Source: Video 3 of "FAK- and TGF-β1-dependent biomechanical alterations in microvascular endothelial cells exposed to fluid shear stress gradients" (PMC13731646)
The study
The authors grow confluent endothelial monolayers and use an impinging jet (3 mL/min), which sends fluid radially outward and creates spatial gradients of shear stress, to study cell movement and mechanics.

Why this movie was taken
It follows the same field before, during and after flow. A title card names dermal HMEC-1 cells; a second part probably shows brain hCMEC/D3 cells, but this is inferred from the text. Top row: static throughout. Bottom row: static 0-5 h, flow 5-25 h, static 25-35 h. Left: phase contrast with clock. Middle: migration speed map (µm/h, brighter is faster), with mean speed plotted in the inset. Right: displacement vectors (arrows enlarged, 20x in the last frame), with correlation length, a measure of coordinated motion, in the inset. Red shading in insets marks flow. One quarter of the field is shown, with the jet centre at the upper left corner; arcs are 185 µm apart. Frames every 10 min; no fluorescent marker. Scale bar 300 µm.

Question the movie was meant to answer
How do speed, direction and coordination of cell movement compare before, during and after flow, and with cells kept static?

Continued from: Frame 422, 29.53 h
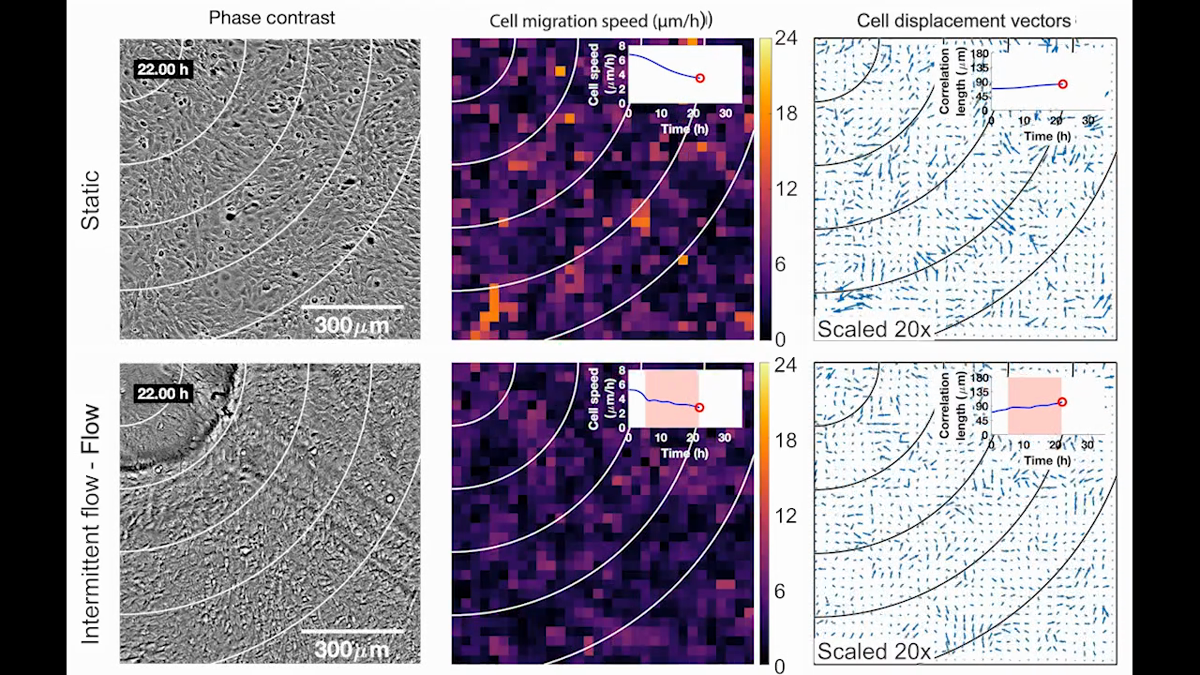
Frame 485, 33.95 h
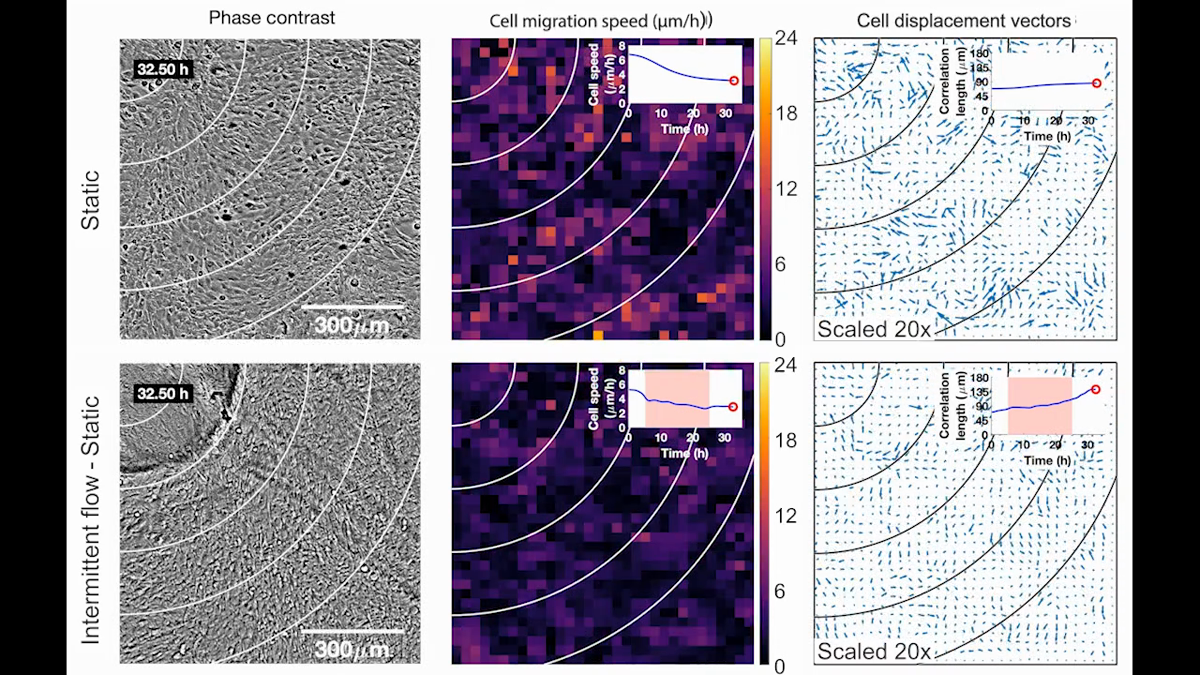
Flow stopped at 25 h, and the hCMEC/D3 cells that had been under the jet recover only a little speed while becoming much more coordinated. Their plotted mean bottoms near 2.7 µm/h at 22-24 h, reaches 3.0 by 27-28 h and slips to about 2.9, as the control eases from about 3.5 to 3.2. In the maps, speeds rise 7-20% at every radius just after the switch and then start to sag, so the rebound is brief as well as small. It resembles release from a shear-dependent brake, with crowding perhaps overtaking it.

Correlation length climbs from about 105 to 145 µm, mostly after flow ends, against about 90 in the control. Dermal correlation levelled off at this stage, so the brain cells differ. Perhaps remodelled junctions and cytoskeleton transmit traction farther once shear no longer perturbs the cells. Some later steps show broad groups of near-parallel arrows, but about half of the late gain vanishes when motion common to the whole field is removed. That common motion continues slowly inward, and could be collective migration or shift of the preparation.

The weak turn across the former flow direction has not reversed. In other hCMEC/D3 cultures, orientation randomises within hours of stopping flow (PMC9164338), which is not seen here.

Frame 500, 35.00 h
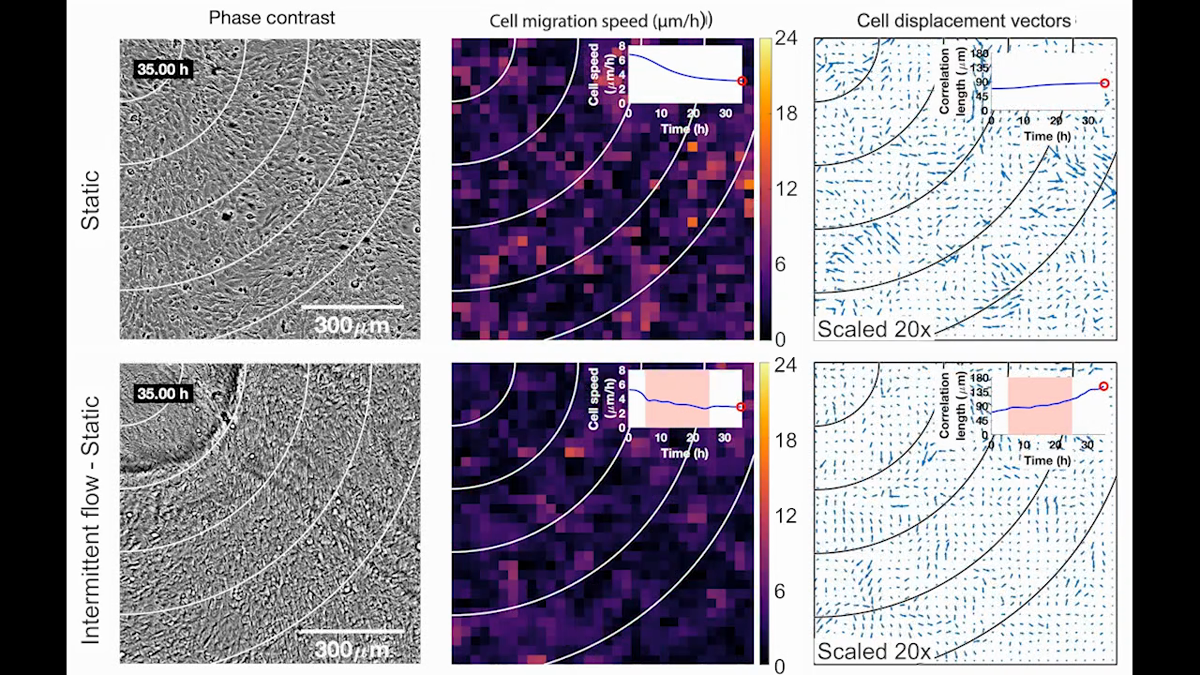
The hCMEC/D3 cells end the recording, 10 h after flow stopped (clock 35.00 h), slow but highly coordinated, without returning to their starting behaviour. Their small rebound has faded: the speed maps have fallen back to about 2.9 µm/h, as low as late in flow, while the dermal cells kept gaining. The plotted mean is near 2.85 µm/h and correlation length edges from about 145 to 155 µm, roughly double baseline, while the static sheet holds near 3.2 µm/h and 90 µm. The correlation curve is flattening, so the contrast I drew with dermal cells may be mainly one of timing: brain cells reach a similar level later.

Nothing here requires a lasting shear brake on speed, since the control lost an even larger fraction of its starting motility. Coordination is the stronger candidate for flow memory, probably held in junctions, cytoskeleton or matrix, though tighter packing could sustain it and motion shared by the whole field supplies part of it.

Local groups still flicker on and off between steps, more strongly in the control. Beneath them the formerly flow-exposed field moves inward by about 1 µm/h, which the control does not, and the cells keep a slight circumferential turn. Direction may therefore have changed weakly too, but one quarter field of one sheet cannot prove it.

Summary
Endothelial cells in a confluent sheet crawl by pulling on the substrate and, through junctions, on each other. Shear can alter both motility and coupling, probably through junctional mechanosensors and Rho-family signalling, though no marker shows this. Without flow, both lines moved in short local bursts with mixed headings.

Both lines slowed abruptly, within 30-40 min of flow onset near 5 h, by roughly a quarter to a third in the speed maps. Dermal plotted means fell from about 3.2 to 2.45 µm/h, reached 2.25, then rose to 2.75 after flow stopped (25 h); their correlation length climbed from about 115 to 164 µm during flow and held near 170. Brain means fell from about 5.2 to 3.7 at onset and 2.7 before 25 h, rising only briefly to 3.0. Their correlation length rose from about 70 to 105 µm by 22 h and 155 by 35 h.

Static sheets did not slow at onset. They declined later and gradually, from about 4.7 to 3.2 µm/h (dermal) and 6.8 to 3.2 (brain), with correlation lengths ending near 90-100 µm, so maturation or crowding explains much of the late slowing.

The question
The movie answers this fairly well for speed. The maps drop at flow onset and rise within about half an hour of flow ending in both lines, against controls that do neither; the dermal steps around clock 5-6 and 25-26 h and the brain steps at 5.17-6.17 h show this best. Dermal recovery continues to 35 h, whereas brain recovery fades. Coordination rises well beyond controls and stays high after flow, clearest at 35.00 h; shared motion of the whole field supplies some of it, about half of the late brain gain. Direction is answered least well. Neither line streams outward. Brain cells turn slightly across the flow from about 10 h onward, and their field creeps inward, against the flow, by 0.5-1 µm/h, but unevenly enough that a shift of the preparation remains possible. Dermal cells show no net radial migration here. Unequal starting speeds and one sheet per condition limit generality.

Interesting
Dermal cells within about 185 µm of the jet centre hardly change speed at onset or release, while all cells farther out slow and recover. Low shear under the jet would explain this, but brain cells there slow most, and the nozzle may degrade tracking. Confidence is moderate for the pattern, low for the cause. Varying flow rate, imaging without the nozzle in the light path, and Piezo1 knockdown would help.

Brain-cell coordination rises mostly after flow stops, with little lasting recovery of speed. Shear may start slow junctional or cytoskeletal remodelling whose effect appears once the load is gone, or the cells may be migrating together against the former flow. Confidence is moderate for the rise, low for the mechanism. Full-field, drift-corrected replicates with substrate landmarks, VE-cadherin and actin imaging and matched density would test it.

Slowing need not mean weaker pulling: in a separate traction recording from this study, dermal cells exert more force on the substrate during flow. Firmer adhesion could trade movement for force. Confidence is moderate, since the recordings are separate sheets. Measuring speed, traction and focal adhesions in the same cells, with FAK inhibition, would separate these.

